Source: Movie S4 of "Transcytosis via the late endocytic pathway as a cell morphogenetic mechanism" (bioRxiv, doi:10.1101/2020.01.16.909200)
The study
The authors film tracheal terminal cells in living Drosophila embryos. Each cell extends a branch containing a subcellular tube; the tube membrane is apical and the outer membrane, including filopodia, is basal. They ask how membrane is shared between the two.

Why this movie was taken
To compare control cells with shibire-ts cells, whose temperature-sensitive dynamin (needed for endocytosis) is inactivated within about 15 min at 34 °C. Tracheal cells express PH::GFP (btl-gal4), a plasma membrane reporter used as an apical marker but also visible in the basal membrane. Display is inverted grey: darker means more signal. The file opens with two panels, control left and shibire-ts right, at 0 min, and ends with a single unlabelled panel at 49.49 min. The paper cites this movie for dynamin block at the onset of tube formation, block in older cells with a tube already formed, and return to permissive temperature; which of these the last panel shows is unsure. The clock may restart between parts. Scale bars 5 µm.

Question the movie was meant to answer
Does inactivating dynamin change cell shape, tube and outer membrane growth, or the distribution of the membrane reporter, and is any change reversible?

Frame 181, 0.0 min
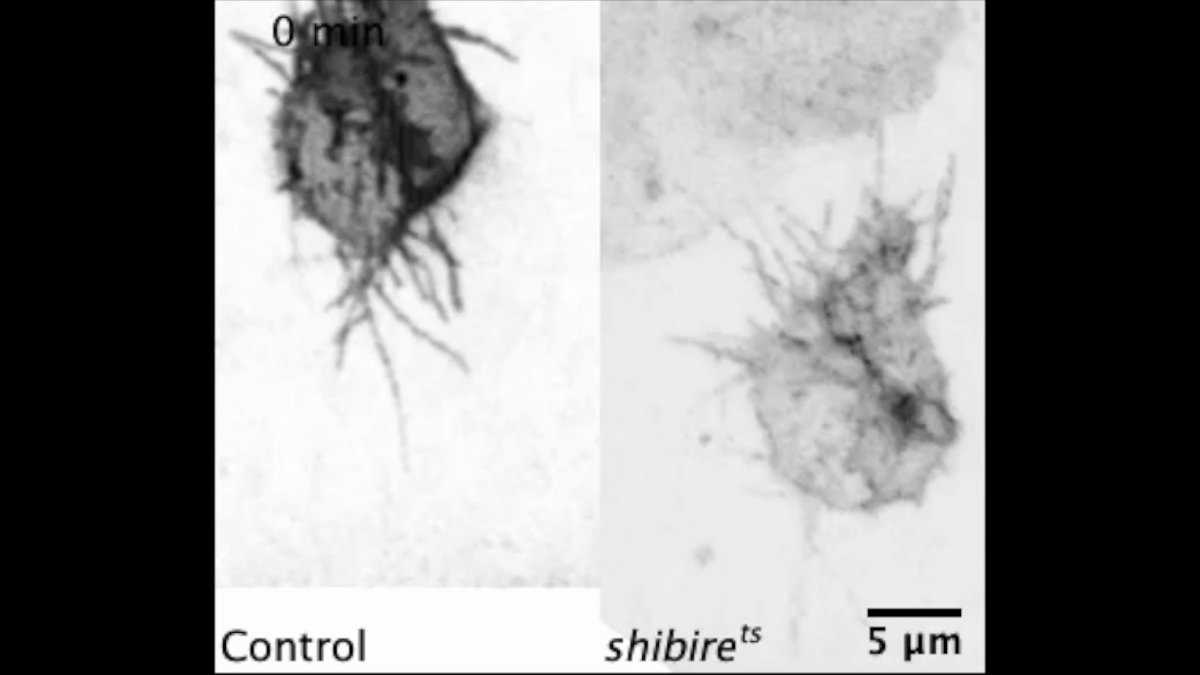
Each tracheal terminal cell is a single migrating cell that builds a branch and, inside it, a membrane-lined tube that will carry air. Actin-rich filopodia explore ahead from the basal surface, while the apical membrane grows inward from the cell's junction with its neighbours to form the tube. Both surfaces must expand together, so membrane has to be delivered and redistributed. Dynamin pinches endocytic vesicles off the plasma membrane; disabling it tests whether internalised membrane contributes to that sharing. PH::GFP probably binds the phosphoinositide PI(4,5)P2, so it marks both surfaces; a PLCδ PH sensor of this kind is mildly enriched apically in embryonic trachea (PMC3707080).

The title gives restrictive temperature and early terminal cells. A dorsal branch tip normally carries two cells, one terminal and one fusion cell (PMC5117212, PMC7056964), and each panel probably shows such a group rather than one cell. In the control, two rounded bodies meet along a dense PH::GFP seam and taper to a tip with a bundle of filopodia, the longest about 10 µm, with shorter ones along the flanks. The shibire-ts group is broader, with thin filopodia on several sides, an irregular internal PH::GFP streak and a small dense patch near one edge, possibly early apical membrane where cells meet. Neither shows an unmistakable long tube. The differences may reflect age, orientation or how long each has been heated, so they are not yet evidence of a dynamin effect.

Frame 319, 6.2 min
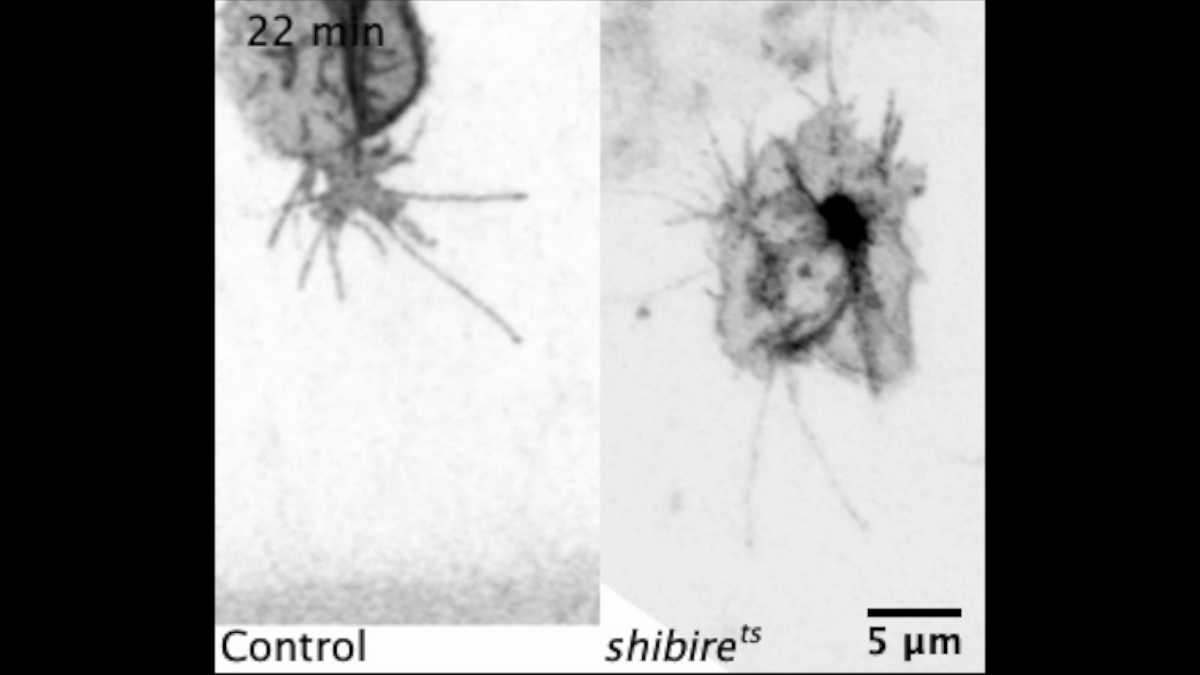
Over 22 min on the movie's clock, the shibire-ts group builds up PH::GFP in a dense mass where its cells meet. The small dense patch and diffuse streak persist at 4-6 min, a clump is clear by 10 min, and the darkest area grows from about 1 to 9 µm² by 22 min, most of it before 20 min, leaving a body about 3 µm across with strands running toward the cell margins. A second, weaker granular patch appears at 17-22 min beside a pale oval in the lobe that is probably the terminal cell. With dynamin disabled, membrane probably keeps arriving at apical domains while vesicles can no longer pinch off, so it piles up in folds or uncut invaginations. A local rise in PI(4,5)P2 could also contribute. Dense signal at the junction is not itself abnormal: the control has a dense wedge between its two bodies at 6-17 min, which then leaves view. The growth from a faint start is the stronger evidence.

Filopodia do not need that retrieval to extend over this period: shibire-ts projections still reach about 9 µm, though the cells stay broad without a single leading tip. The control starts a small protrusion by 16-22 min and its filopodia keep turning over; one more than 15 µm long at 8 min is about half that by 16 min. Neither shows a clear elongated tube.

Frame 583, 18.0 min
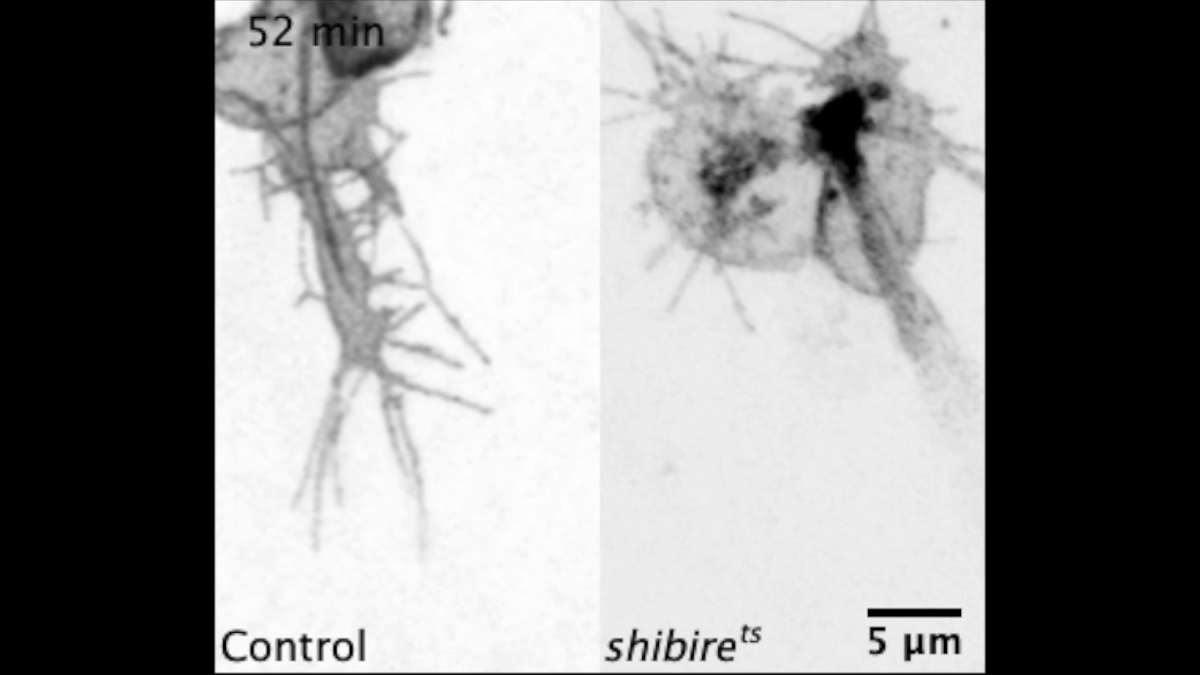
The control cell now builds its branch and tube together, while the shibire-ts cell keeps retaining membrane without making a comparable branch. The control's foot of 22 min sends out a thin, filopodia-rich extension by 33-34 min; by 52 min this is a trunk reaching about 13 µm beyond the rounded body, with paired PH::GFP lines from 45-48 min marking the growing tube, which stops about 4 µm short of the trunk end. Outer and apical membrane are therefore expanding in step.

In the shibire-ts panel, the dense mass at the cell junction grows only slowly now, to about 4 µm across, and becomes irregular. The granular PH::GFP patch in the terminal-cell lobe, next to a pale oval that is probably its nucleus, also enlarges. It is the better sign of membrane held inside this cell, because the junction is shared. Both fit continued delivery without dynamin-dependent retrieval. Two lobes now separate clearly, probably the terminal cell and the fusion cell, and both bear filopodia, so protrusion alone does not make a branch. The band leading away is probably the connecting stalk rather than new outgrowth.

The recovery section opens with this same 52 min state, so reversibility is still untested.

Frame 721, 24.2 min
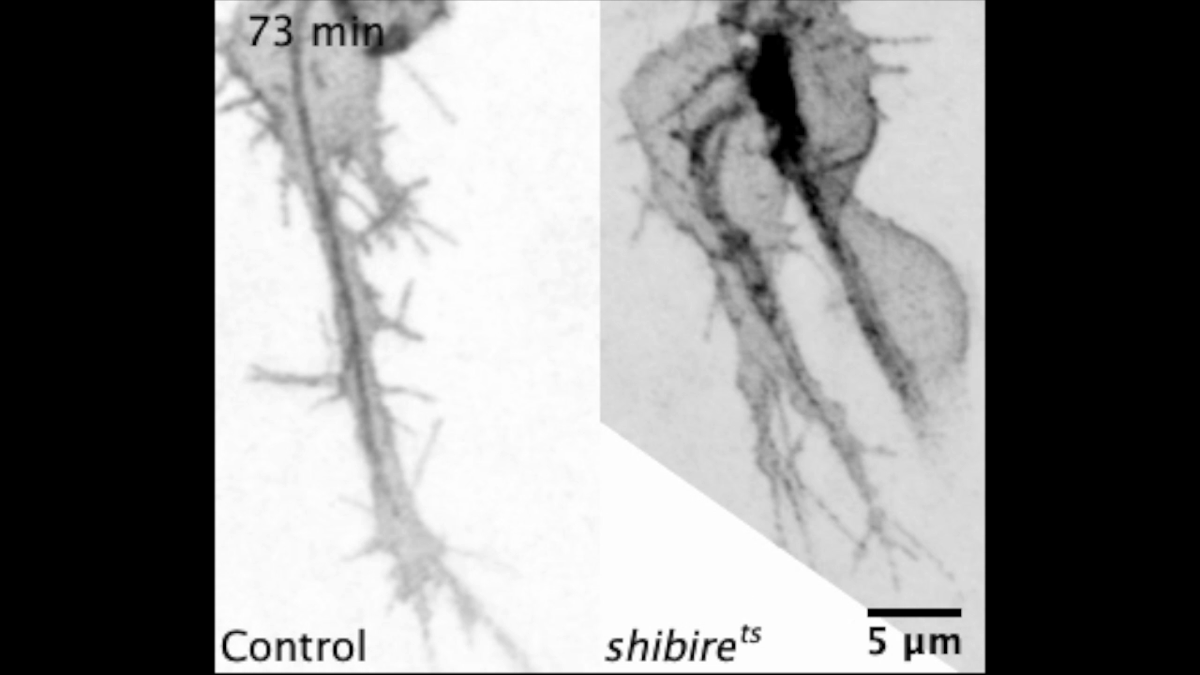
The shibire-ts terminal cell is recovering, and by 73 min on the movie's clock it builds the branch it lacked under block. The section is titled Recovery, so this is the return to permissive temperature. At 55 min the cell still has only thin filopodia. By 61 min they lengthen in one direction, by 64-67 min two thicken at their bases, and by 68-73 min they are two processes roughly 10-15 µm long with filopodial tips, rising from a shared, broadening base.

The irregular PH::GFP patch in this cell thins and stretches over the same minutes, becoming paired lines that curve past a pale oval, probably the nucleus, and enter one process by 69 min. This looks like an early tube. Restored dynamin probably lets the trapped membrane be retrieved and redistributed to both surfaces, though unfolding in place could contribute.

The very dense mass where terminal cell, neighbouring lobe and stalk meet does not shrink, so the recovery is seen in the terminal cell's own patch rather than at this shared junction. The stalk alongside, with its cell body bulging to one side, already carries a tube. The control's branch and tube advance steadily, about 10 µm in 21 min.

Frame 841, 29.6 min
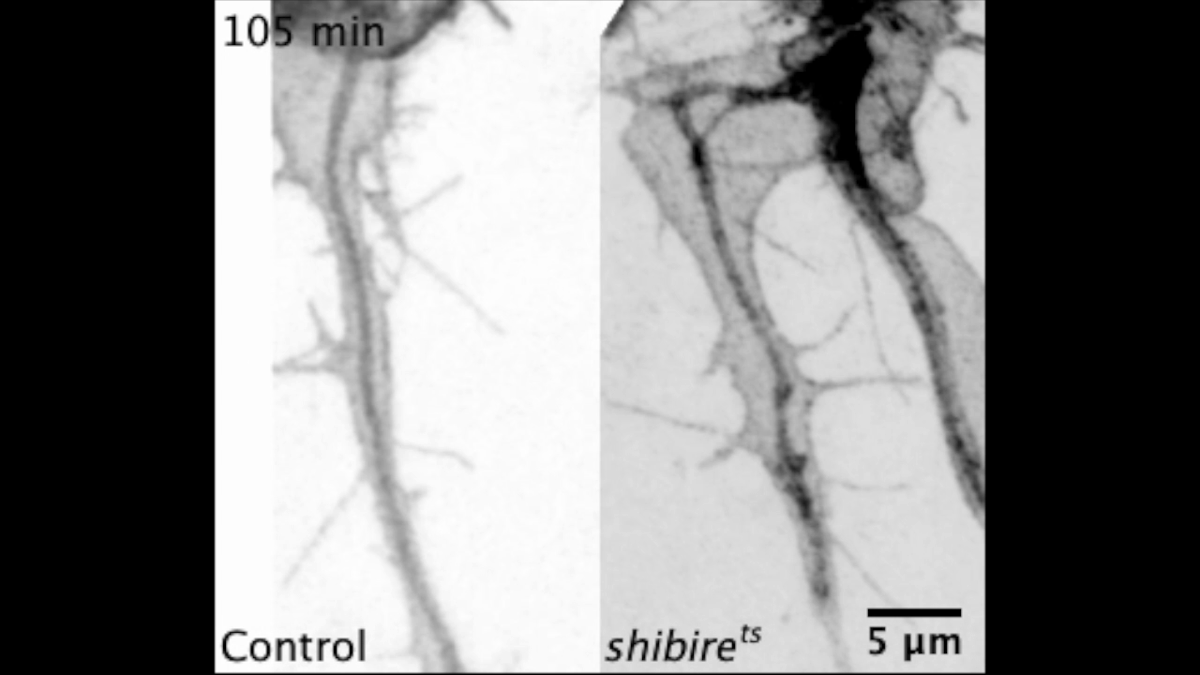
The recovering shibire-ts cell now turns its rescued outgrowth into a single tubed branch, so the block on tube formation is largely reversible in this cell. Its two processes join from the base outward: one trunk with a forked end is present by 74 min, and the gap between the fork arms narrows to small holes by 79-81 min, so the space between them fills in rather than one process being lost. A dense, convoluted PH::GFP patch lies in the trunk along the tube, with fainter membrane lines ahead of it. As that patch shifts outward, the membrane behind it straightens into a slender tract, and by 95-105 min irregular dense membrane extends almost to the visible branch end. Excess apical membrane is probably being unfolded or recycled into tube growth, although continuing secretion could also supply it.

Near the cell body, two PH::GFP tracks converge into the tube from about 74 min; they may be two tube roots or one folded apical membrane, so recovery need not restore normal geometry. The dense mass at the junction with the neighbouring lobe and stalk persists. The control keeps a smooth, continuous tube as its growing tip leaves the view.

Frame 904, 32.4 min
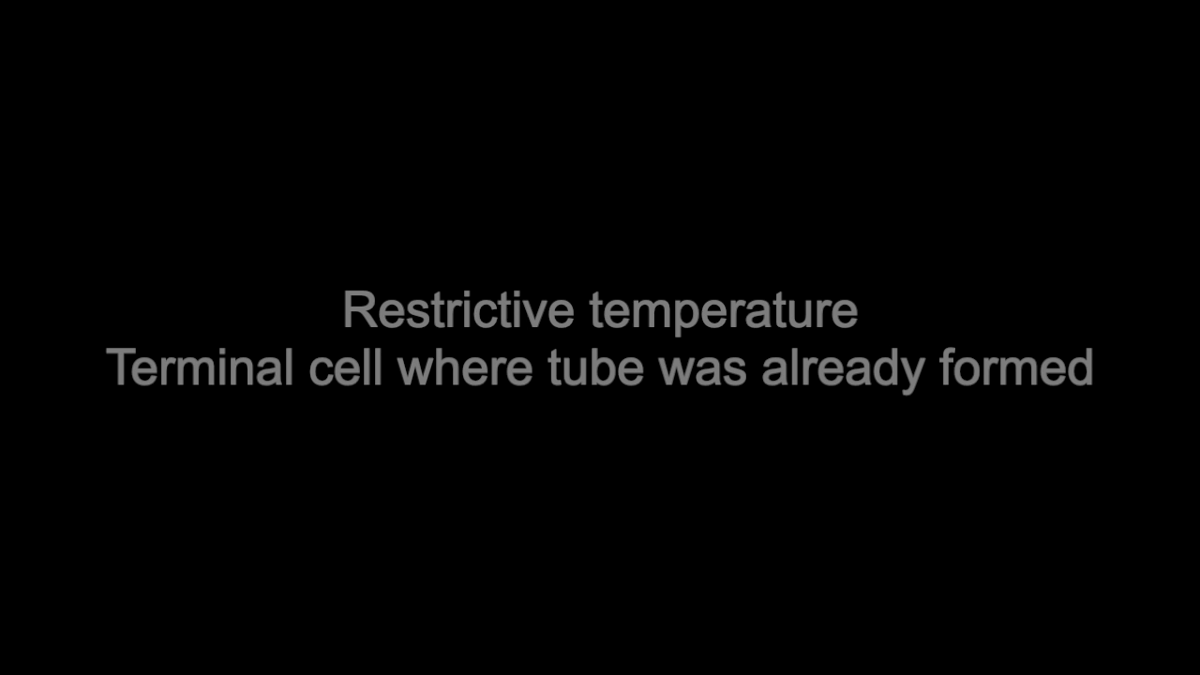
No cell changes over this interval: both are held at their 105 min state, and then a title opens a new experiment, so the recovery result stands as described. The neighbouring dense PH::GFP mass runs into a long, rough-edged tube with a cell body bulging beside it. This is probably the dorsal-branch stalk that supplies the terminal cell, not a second terminal branch. Dense membrane at the junction and an open-looking stalk tube therefore exist side by side, and the junction signal need not all belong to the terminal cell.

The title says dynamin will now be blocked in a terminal cell that already has a tube. This separates two possible roles. If dynamin is needed only to start the tube, an existing one should keep its shape and perhaps go on growing. If apical membrane is continually retrieved, blocking that step should make PH::GFP-marked membrane build up along the tube or at its growing end. The final panel probably shows this older cell, and its clock should not be read as continuing from 105 min.

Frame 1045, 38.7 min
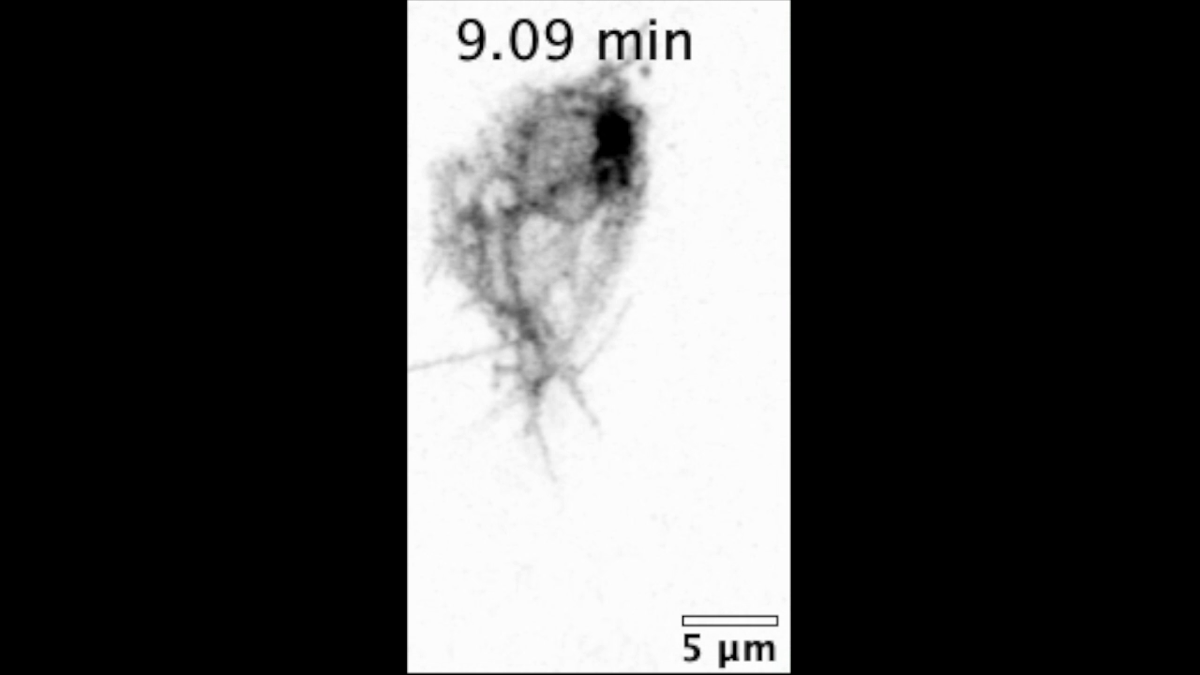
The older terminal cell keeps its tube while PH::GFP builds up at its rear within minutes, so dynamin-dependent retrieval may still matter after a tube exists. Dense signal is already there at 0-1 min as an elongated patch; it condenses by 5 min, and by 9 min is a very dense mass about 2 µm wide, its darkest area having risen from about 2 to 6 µm² with dips as focus shifts. The mass probably sits where apical membrane enters from the stalk, a place that is also dense in untreated tracheal cells, so only the increase points to the block, and no control of this age is shown. Uncut invaginations or local PI(4,5)P2 enrichment could explain it.

The tube is probably the inner of two PH::GFP tracks running from the cell body toward the tip. It persists, and signal strengthens near its front, possibly a second site of build-up. A rounded body beside the rear mass, visible as a faint ring from the start, is probably the neighbouring fusion cell.

Filopodia still turn over: the long tip pair is replaced by shorter projections while long lateral ones extend. The branch does not clearly advance, but 8 min is too short to call growth arrest, and the time since heating is unknown.

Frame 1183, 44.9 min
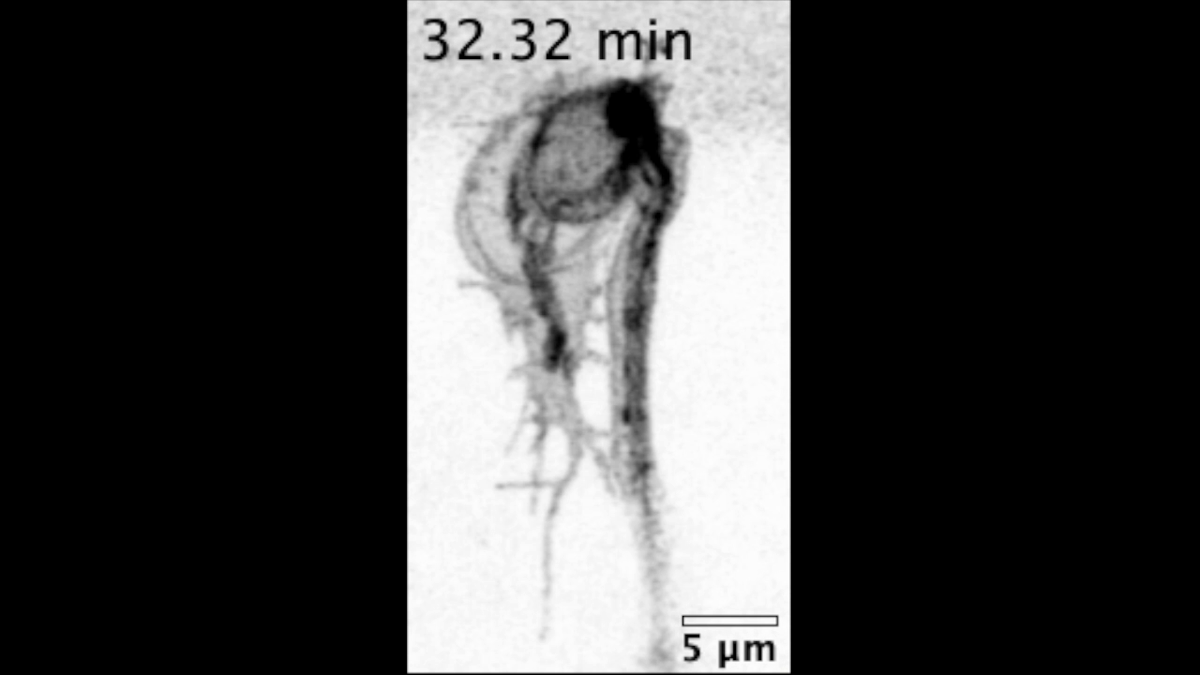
With dynamin probably still blocked, the older terminal cell first lengthens branch and tube together, and then its tube loses ground. From 9 to about 24 min the filopodia-bearing trunk and the PH::GFP-lined tube both gain roughly 3 µm relative to the rear mass. By 32 min the trunk end has hardly moved, but the tube is thicker, uneven and ends in a dense clump 2-3 µm further back. Filopodia keep turning over, one at the tip reaching about 10 µm. Delivered apical membrane is probably folding or buckling instead of lengthening the tube, though bending out of focus could also shorten it.

The rear mass persists and spreads along the junction with the stalk, its darkest area roughly doubling from 9 to 32 min, so build-up continues more slowly than at first. The round body beside it, about 5-6 µm across with a sharp rim, is probably the neighbouring fusion cell: PH::GFP outlines it like a plasma membrane and its inside carries more signal than the terminal cell's cytoplasm, whereas a nucleus should look paler.

The long, filopodia-poor tubed tract emerging alongside is probably the dorsal-branch stalk coming into view, since it was faintly present at 9 min, rather than new terminal-cell growth.

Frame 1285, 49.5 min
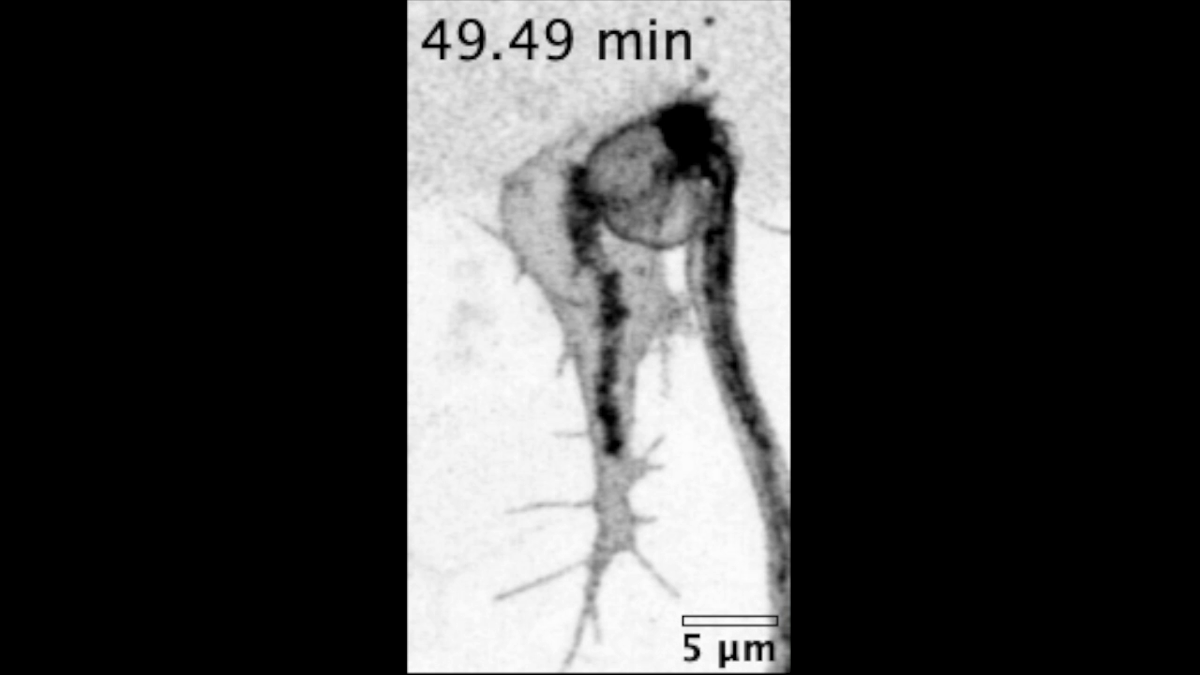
The older terminal cell lengthens its branch again despite the probable dynamin block, and the tube goes with it, so neither growth process is stopped. From 32 to 49 min the PH::GFP-lined tube gains roughly 3-4 µm relative to the rear mass, and the filopodia-bearing trunk ahead of it advances by a similar amount. Some of the tube's gain may be buckled membrane straightening or returning to focus, since it had reached nearly as far at 24 min.

What fails is tube shape. The paired lines give way to a dense, beaded tract, kinked near its root at 37-43 min and ragged beside the round body by 49 min. Secretion probably still supplies apical membrane that, without retrieval, folds and perhaps crowds the lumen, which PH::GFP does not show directly. The rear mass does not clear, so nothing here suggests recovery.

Filopodia keep turning over. The round body, probably the fusion cell, shows a clear internal boundary through most of this interval, so a second cell or compartment may overlap it.

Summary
A tracheal terminal cell grows by expanding two membranes together: basal membrane as branch and filopodia, apical membrane as the internal tube. In the control, a filopodia-rich extension at 33-34 min becomes a trunk about 13 µm long with a smooth PH::GFP-lined tube by 52 min, and both continue to 105 min. In shibire-ts, a dense PH::GFP mass grows where terminal cell, neighbouring lobe and stalk meet, mostly before 20 min, and a weaker patch forms inside the terminal cell from 17-22 min. Filopodia turn over but no comparable branch forms by 52 min. In the recovery section the cell extends two processes by 68-73 min. The space between them fills in to make one tubed branch by 74-81 min, and the terminal cell's patch stretches into a tube tract by 95-105 min. In the older cell, on a restarted clock, a rear mass enlarges from the start. Branch and tube lengthen to 24 min, the tube falls back by 32 min, then both advance again, with the tube dense and beaded by 49 min. Delivery without dynamin-dependent retrieval probably explains the accumulation.

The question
The movie answers partly. Blocking dynamin at the onset of tube formation changes cell shape, prevents a visible branch and tube, and concentrates the reporter internally (compare both panels at 52 min). The change is largely reversible in one terminal cell: a branch and tube are present at 105 min, although the dense mass at the shared junction remains. In the older cell, the reporter builds up by 9 min and the tube is misshapen at 49 min, but tube and branch still lengthen, so growth is not abolished. Few cells are shown, the older cell has no control beside it, the control's own junction leaves view, and endocytosis itself is not seen. The dense masses are clipped in the display, so amounts cannot be compared between panels. PH::GFP alone cannot separate extra membrane from PI(4,5)P2 enrichment, or show membrane moving from apical to basal.

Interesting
1. The densest PH::GFP sits where terminal cell, neighbouring cell and stalk meet, in both shibire-ts experiments, and it does not clear. The control here and the untreated PH::GFP cell in the paper's Movie S1 are also dense there, so the place is normal and only its growth suggests a block. The patch inside the terminal cell, which does disperse, is the better readout. Fairly sure of the place, unsure how much belongs to each cell. Test: label the terminal cell alone with a transmembrane apical marker, then electron microscopy for uncut invaginations.

2. Filopodia keep turning over while branch growth fails, so protrusion and stable outgrowth seem separable. Filopodia may need little new membrane, while a trunk needs recycled membrane. Fairly sure of the observation, unsure of the cause. Test: measure filopodial dynamics and basal area with an actin reporter, before and after the shift.

3. In the recovered cell, two PH::GFP tracks converge into one tube. Stored membrane might have seeded two tube roots, or one apical domain might be folded. Low confidence. Test: three-dimensional imaging with a luminal marker, and whether the larva keeps a branched lumen.

